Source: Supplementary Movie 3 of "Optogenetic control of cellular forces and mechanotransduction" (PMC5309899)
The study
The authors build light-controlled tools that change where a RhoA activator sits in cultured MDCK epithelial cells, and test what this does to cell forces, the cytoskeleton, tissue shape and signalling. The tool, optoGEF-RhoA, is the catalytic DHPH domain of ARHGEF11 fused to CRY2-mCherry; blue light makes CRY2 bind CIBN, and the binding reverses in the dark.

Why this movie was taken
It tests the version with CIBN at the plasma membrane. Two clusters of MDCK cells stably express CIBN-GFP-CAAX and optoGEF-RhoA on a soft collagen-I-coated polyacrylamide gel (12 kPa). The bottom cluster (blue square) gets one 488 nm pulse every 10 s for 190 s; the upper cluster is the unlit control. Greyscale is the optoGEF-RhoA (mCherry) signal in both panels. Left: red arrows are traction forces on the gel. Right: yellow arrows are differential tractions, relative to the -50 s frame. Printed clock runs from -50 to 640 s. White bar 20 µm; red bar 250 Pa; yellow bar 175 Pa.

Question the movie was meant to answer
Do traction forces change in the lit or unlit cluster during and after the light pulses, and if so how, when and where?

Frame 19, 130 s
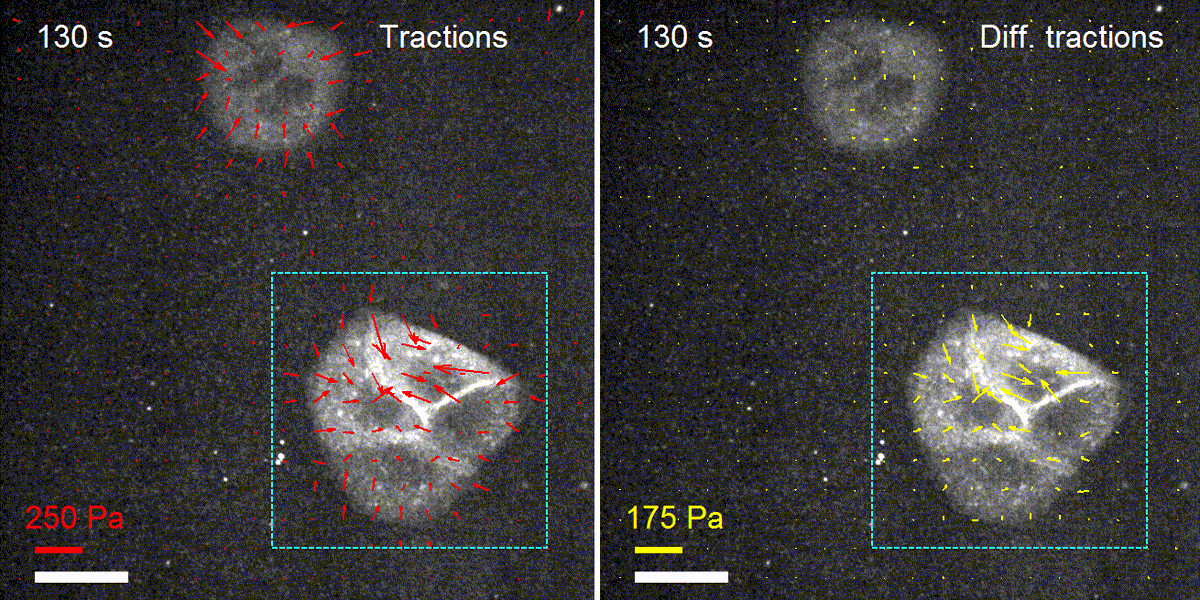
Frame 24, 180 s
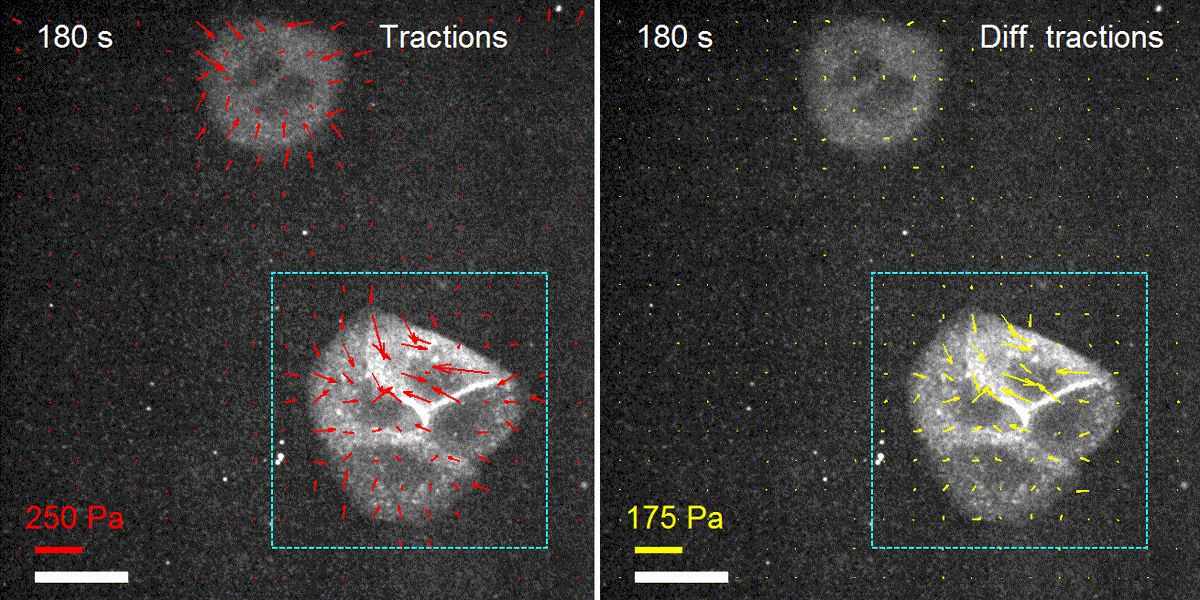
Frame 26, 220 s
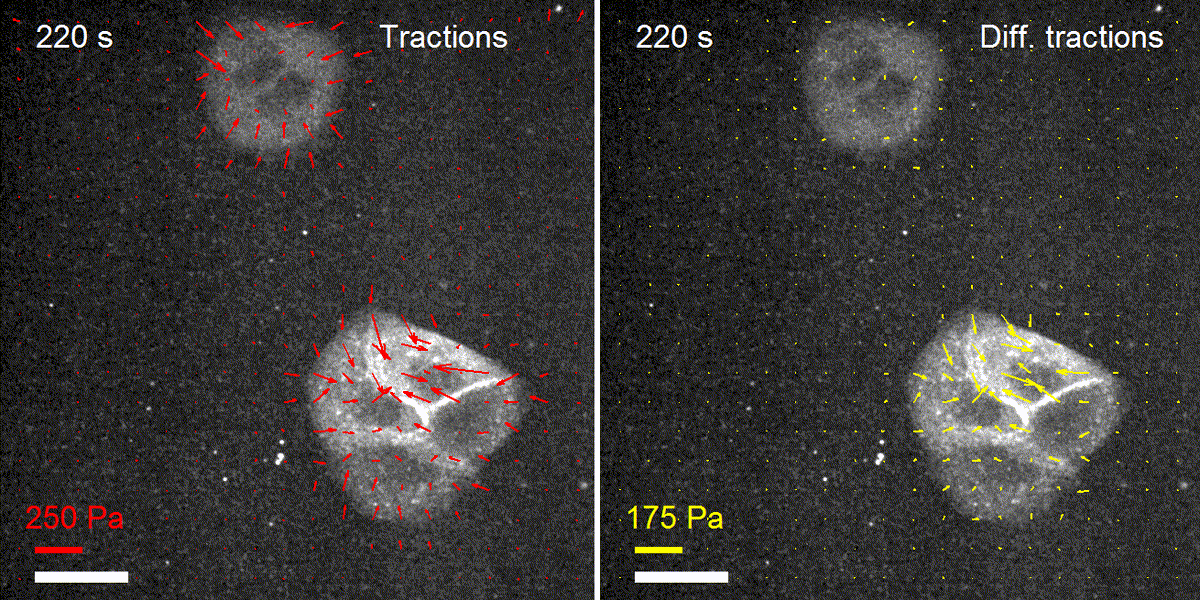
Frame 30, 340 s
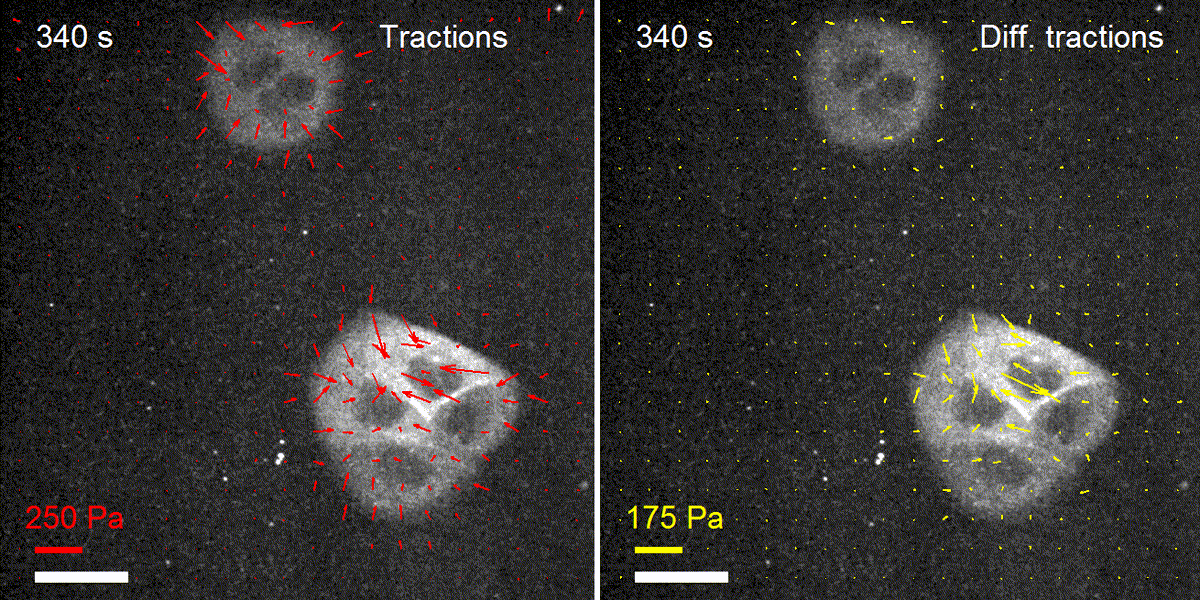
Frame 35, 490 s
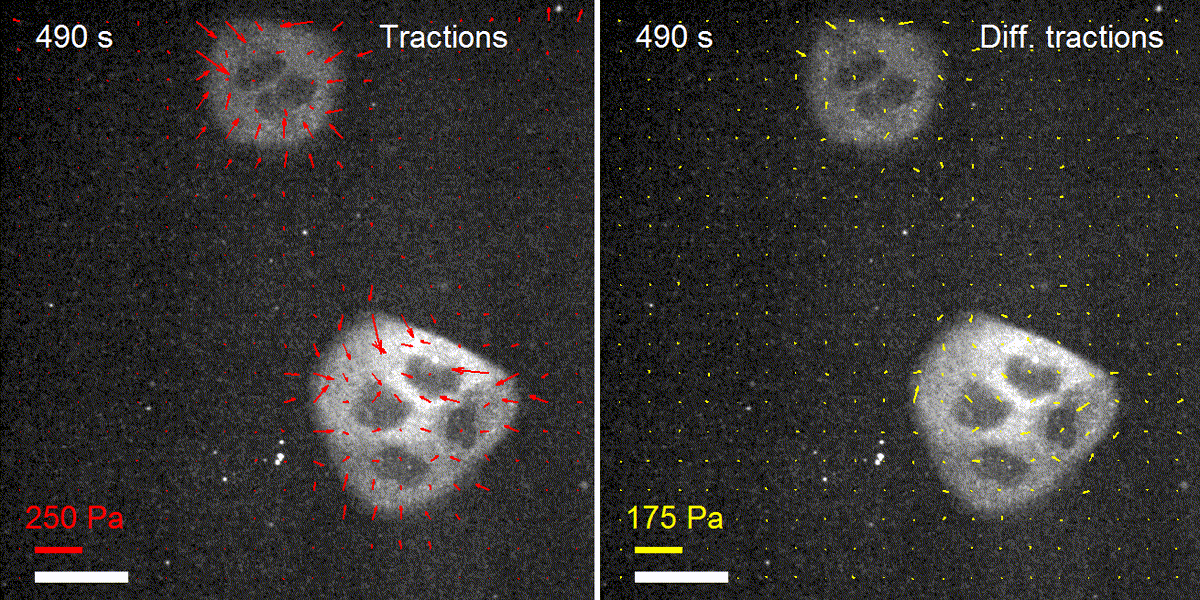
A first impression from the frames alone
Force holds while the membrane activator is already leaving, suggesting the force step is saturated. Seen: by 280-310 s puncta and the broader contact band have faded and cytoplasm has refilled. Yet most differential tractions keep plateau size, and most of the fall comes only after 310 s, when the last contacts fade. On the way up, force levelled off by about 110-130 s with the activator still in place. Inference: membrane GEF during the pulses may exceed what RhoA, ROCK or myosin can use. One saturating step would then explain both the early plateau and the delayed relaxation, without needing slow myosin dephosphorylation alone. The alternative is a simple lag in GAP or phosphatase activity.

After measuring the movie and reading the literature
Cell force outlasts the departing membrane activator
In the one lit island filmed, the cells kept their full extra pull for about two minutes after the light stopped, although roughly 30% of the recruited RhoA activator had by then left the membrane; an ordinary delay between activator and force can explain most of this, and saturation is untested.

First, what could not be tested. The claim that force is saturated needs graded light doses, several islands, and a readout of RhoA or myosin alongside force. This movie has one lit island and one dose. The only related test available, whether the force lag shrinks as activator leaves, was not significant.

What is seen, in 1 of 1 lit island: blue light draws the RhoA activator to the membrane and the cells pull harder. After the light stops, extra traction is about unchanged from 190 to 310 s (mean differential arrow 42.2, then 43.3 Pa) and falls mainly between 340 and 430 s; the unlit cluster only drifts. Recruitment is already 0.85 at 280 s and 0.71 at 310 s, and a cytosol-depletion index agrees. Fall half-times are 333-343 s for activator and 370-388 s for force. Resampling arrows gives force at 310 s of 0.97 (0.82-1.16), against 0.67-0.70 for recruitment; 8 of the 12 strongest arrows hold to within 10%, and 2 of 12 fall below the recruitment level. The hold is not perfectly flat: projections dip at 250 s, one to 0.90. About 70% of the activator is still present, and puncta are reduced rather than gone.

The early force plateau at 110-130 s is no evidence for saturation, because recruitment levels off at the same time. Force against recruitment traces a wide loop, about 0.35 rising and 1.0 falling near index 0.7. Static saturation cannot do that; a lag can. A 28 s linear lag fits both limbs fairly well but under-predicts force at 310-340 s by about 0.15. A compressive step improves the raw-index fit. Against it, residuals are correlated, the rise alone rejects saturation, and asymmetric lags match or beat it with other recruitment indices.

Other movies support a lag but show no recovery of force. With mitochondrial sequestration, traction starts to change after 20-30 s and reaches half of its 190 s change near 90 s. In Movie 1 membrane signal persists after two pulses.

The paper plots the ingredients separately. Its RhoA reporter stays high about 2.5-3 min after light-off, so the hold may arise at or above RhoA. Against the claim, averaged traction after 40 min of light shows no obvious long hold, and two pulses give a smaller peak than sustained pulsing. PMC9989885 later published asymmetric, saturable kinetics in a CRY2/CIBN RhoA system; only the direct loop in one island is left as new.

Verdict: a real, ordinary activator-to-force lag; compression possible, unproven.

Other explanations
1) One saturating step explains both plateau and delay. For: force near flat while the index falls from 1.0 to 0.7. Against: the loop; recruitment plateaus with force; Fig. 2k two pulses raise mean traction about 170 to 220 Pa, whereas sustained pulsing gives about 150 to 223 (2g) and 170 to 255 (2i), by eye, so lower dose does not give the same peak, though cell sets differ and duration is confounded. About 5%.
2) Linear lag, slower off than on (25 s up, 37-48 s down), no saturation. For: Movie 4, where cytosol drops 204 to 164 to 154 in 20 s, yet differential traction area is unchanged at 20 s and half of its 190 s value only near 90 s; AICc close to or better than Hill with two of three recruitment indices. Against: under-predicts force at 310-340 s by about 0.12-0.15; Movie 4 cells have very high baseline force and could be saturated themselves; one cell pair measured. About 50%.
3) Lag plus moderate compression. For: best fit with the raw index, lag that shrinks. Against: not significant over nodes, one island. About 35-40%.
4) Wrong membrane pool: contacts and cytosol dominate the mCherry index, while traction depends on basal activator that this plane does not isolate. Untested, could overlap with 2 or 3.
5) Display or drift artefact. Against: two separately drawn panels and pixel counts agree, control shows no bump; 1-2% of island pixels near the display ceiling, and the cytosol index, whose mask averages stay below it, agrees. Below 5% for the lag; the exact flat shoulder rests on two or three frames 30 s apart.

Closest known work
NEAREST: PMC9989885 (Biophys J 2023; passages opened). CRY2/CIBN RhoA activation with traction force microscopy. Active RhoA response builds in about 20 s and decays in about 50 s; activation is 'fast, asymmetric, and saturable', smoothed by actomyosin persistence; stress saturates with pulse length (about 25-50 ms); the centre of relaxation moves later with dose and then saturates. Same: fast rise, slow delayed fall, saturation idea, and the graded-dose test that the first reader proposed. Differs: timing is inferred from a model of strain energy in single patterned cells. LEFT AS NEW: only a direct recruitment-against-force loop in one MDCK island, which I did not see in the passages read.
PMC5477492 (Nat Commun 2017; passages opened): local RhoA activation raises force, with rapid relaxation when recruitment stops; mostly elastic mechanics. No saturation analysis in the passages seen.
PMC5309899 (source; opened): recruitment, RhoA reporter and traction in separate experiments.
PMC7710677 (abstract opening only): GEF-H1-dependent Rho amplification; not traction decay.

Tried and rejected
First gap-filled greyscale masked 65% of the island because of coloured palette dither; redone with stricter masks. First arrow script returned nothing, rewritten. Projection on the plateau pattern used to reject late drift; yellow pixel area, which cannot reject it, stays at about 0.4 after 500 s while projections fall to 0.1-0.2. A free pure delay fitted to about zero. Two-stage linear lags gave no gain. Static saturation rejected. Shrinking lag as proof of compression: not significant. Single-arrow timing too noisy where arrows cross.

